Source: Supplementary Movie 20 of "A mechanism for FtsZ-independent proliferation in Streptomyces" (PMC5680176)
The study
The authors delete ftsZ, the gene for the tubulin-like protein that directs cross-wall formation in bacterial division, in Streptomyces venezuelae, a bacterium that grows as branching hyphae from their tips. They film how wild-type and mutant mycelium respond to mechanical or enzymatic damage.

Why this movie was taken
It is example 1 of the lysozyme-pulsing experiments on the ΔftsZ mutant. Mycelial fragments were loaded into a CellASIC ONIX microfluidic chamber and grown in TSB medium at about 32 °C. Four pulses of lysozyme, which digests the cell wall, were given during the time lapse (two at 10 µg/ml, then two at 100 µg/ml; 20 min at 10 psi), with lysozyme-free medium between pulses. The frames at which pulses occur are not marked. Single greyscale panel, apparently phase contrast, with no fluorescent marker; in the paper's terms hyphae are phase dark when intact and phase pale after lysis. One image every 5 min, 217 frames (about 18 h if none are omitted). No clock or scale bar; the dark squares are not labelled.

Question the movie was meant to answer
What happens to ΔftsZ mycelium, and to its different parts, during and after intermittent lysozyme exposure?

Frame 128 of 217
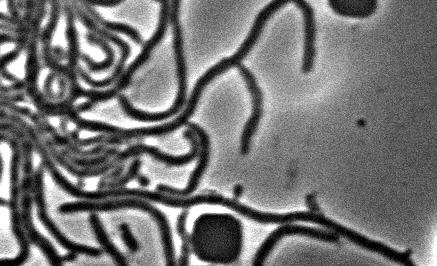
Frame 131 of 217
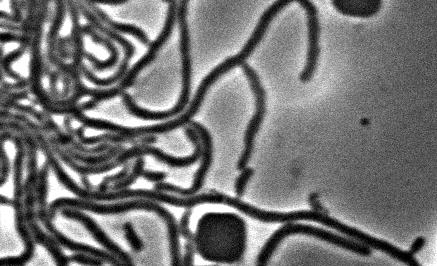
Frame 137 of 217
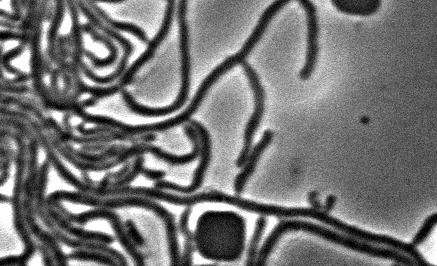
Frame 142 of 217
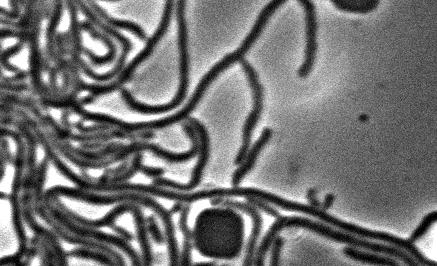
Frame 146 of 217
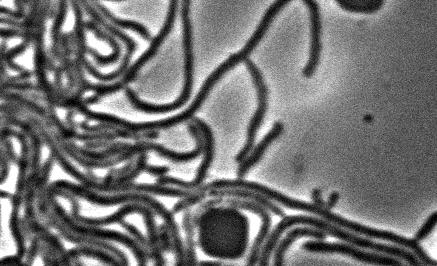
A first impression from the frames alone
Tip arrest is shared across each mycelium, abrupt and without immediate lysis, at a different time in each. Seen: both outward branches grow steadily to about frame 130, then gain nothing, and the other tips of that network also hold. The lower hypha's bud slides past one of them and stops only near frame 136. All stay phase dark. My earlier notes from the wider view say distant tips of the same two mycelia stop at the same two frames. Inference: tips in one undivided cytoplasm share a quantity that can collapse, such as turgor, membrane potential or a precursor pool, so one local wound can halt growth at a distance long before lysis. The background predicts spread of lysis, not a separate shared growth arrest. Unmarked pulses could be the trigger.

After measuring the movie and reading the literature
Each bacterial network halts all tips together
In one filmed field, a branching bacterium that cannot make cross-walls stopped growing network by network after enzyme pulses: 11 of 11 scored tips of one network halted within about four frames, and 7 of 7 scored tips of a touching network halted together about half an hour later, long before either visibly burst.

What is missing comes first: pulse times are unpublished and could not be recovered, no wound was found, there is no turgor probe, and separate timing of mycelia rests on one field. Cause and mechanism are untested.

Streptomyces hyphae extend only at tips, and a ΔftsZ mycelium, lacking cross-walls, should be one continuous cell. The reader saw tips stop together in one mycelium near frame 130 and in its neighbour near 136, all phase dark. That holds.

Movie 21 is the stable wide view of the same experiment. Two fragments give mycelia A and B, traced through frames 76-112. Nine of nine A kymographs stop at 129.25-130.5. By growth front, 11 of 11 A tips stop at 129-133 and 7 of 7 usable B tips (of 9 attempted) at 135-136. Dropped B9 read 126-129 in a crowded spot, and B6 needed a time limit because its parent hypha was pushed aside; four of seven B kymographs were poor or failed. Growth in B's left region falls from 527 to 71 pixels in one frame. Mycelium C grows through both arrests and drops at 160-162, then shows new dark pixels at 172-174. Membership fits better than position (R² 0.90 against 0.45 linear, 0.72 quadratic), though the two are partly confounded.

Three of three A segments narrow 6-7% over frames 130-132, while the one usable B segment is unchanged and narrows, more slowly, at B's arrest. Phase darkness falls later. This favours turgor loss over lost membrane potential alone. Small tip retraction and an apparent, optical width count against certainty.

Of three other ΔftsZ movies, Movie 22 stops cleanly at 88-89 and pales at about 122-124; Movie 24 rebounds before stopping; Movie 18, under continuous lysozyme, fades over about five frames, against abruptness. Wild-type Movie 27 shows local lysis with growth continuing. Movies 22 and 24 stopping at similar times keeps a pulse trigger open.

The source paper reports the core: 'the whole colony stopped growing, as if turgor was lost, but it remained phase dark'. Fig. 3a shows 645 and 680 min, the two arrests, without comment; Supplementary Fig. 5 shows only stills.

So the observation is real in this field, and its main content and favoured cause are in print. Left over are timing by mycelium, narrowing, and one bud that halts with its parent and regrows by eye at about 156-166: modest, testable and unreplicated.

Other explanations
1. Pulse onset stops tips directly: three arrest times (about 130, 136, 161) in one field speak against a single onset; but Movies 22 and 24 both stop near frame 89-90, which is for a shared pulse time, and separate pulses for C are possible. A pulse that weakens walls until each mycelium fails is compatible with the best explanation. As sole cause about 0.12.
2. Medium front or position: A tips 487 px apart agree while A and B tips 68 px apart differ; membership R² 0.90, linear position 0.45, quadratic position 0.72 (five terms). B lies left and below, so it is partly confounded. About 0.08.
3. Loss of membrane potential or precursors with turgor intact: predicts no narrowing, so narrowing is against it, but no probe was used and loss could follow the same leak. About 0.17.
4. Focus, drift or splice artefact: C grows through both arrests and the field is steady. About 0.01.

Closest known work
Nearest, opened: PMC5680176 (source paper). Same strain and enzyme; whole-colony growth stop while phase dark, with turgor suggested. Left as new: two touching mycelia stopping separately, the near one-frame drop, narrowing at arrest, and arrest under pulsing, from one field. PMC4909990 (opened by passages): cross-membranes in Streptomyces, including an S. coelicolor ftsZ mutant, 29% impermeable to GFP; no growth arrest in the passages read. Abstracts only, not opened: PMC5519613, Aspergillus niger, 58% of wild-type and 17% of ΔhexA hyphae keep growing after a neighbouring compartment is cut; PMC3869158, E. coli losing cytoplasmic GFP while still phase dark, in single cells.

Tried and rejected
Tests the claim needs that could not be run: pulse log against arrest (not published; background jumps only at frames 49-50, none at the arrests); wound location (none found); turgor or membrane-potential probe (no such channel); a second field with several timed mycelia (all five movie openings and all calls used). Movie 20 registration drifted, so Movie 21 was used. First regression crashed; B8 (no pixels) and B9 (126-129, crowded; taken at face value it is against B's timing) were dropped after inspection, and B6 was limited to frames before 140 (unrestricted value 145). These choices were made knowing the expected time. Kymographs B2, B5, C2 and C3 unusable; C1 gave 151.75, where its path ended. A-B lineage was traced in frames 76-112; some crowded B tips were assigned partly by location.

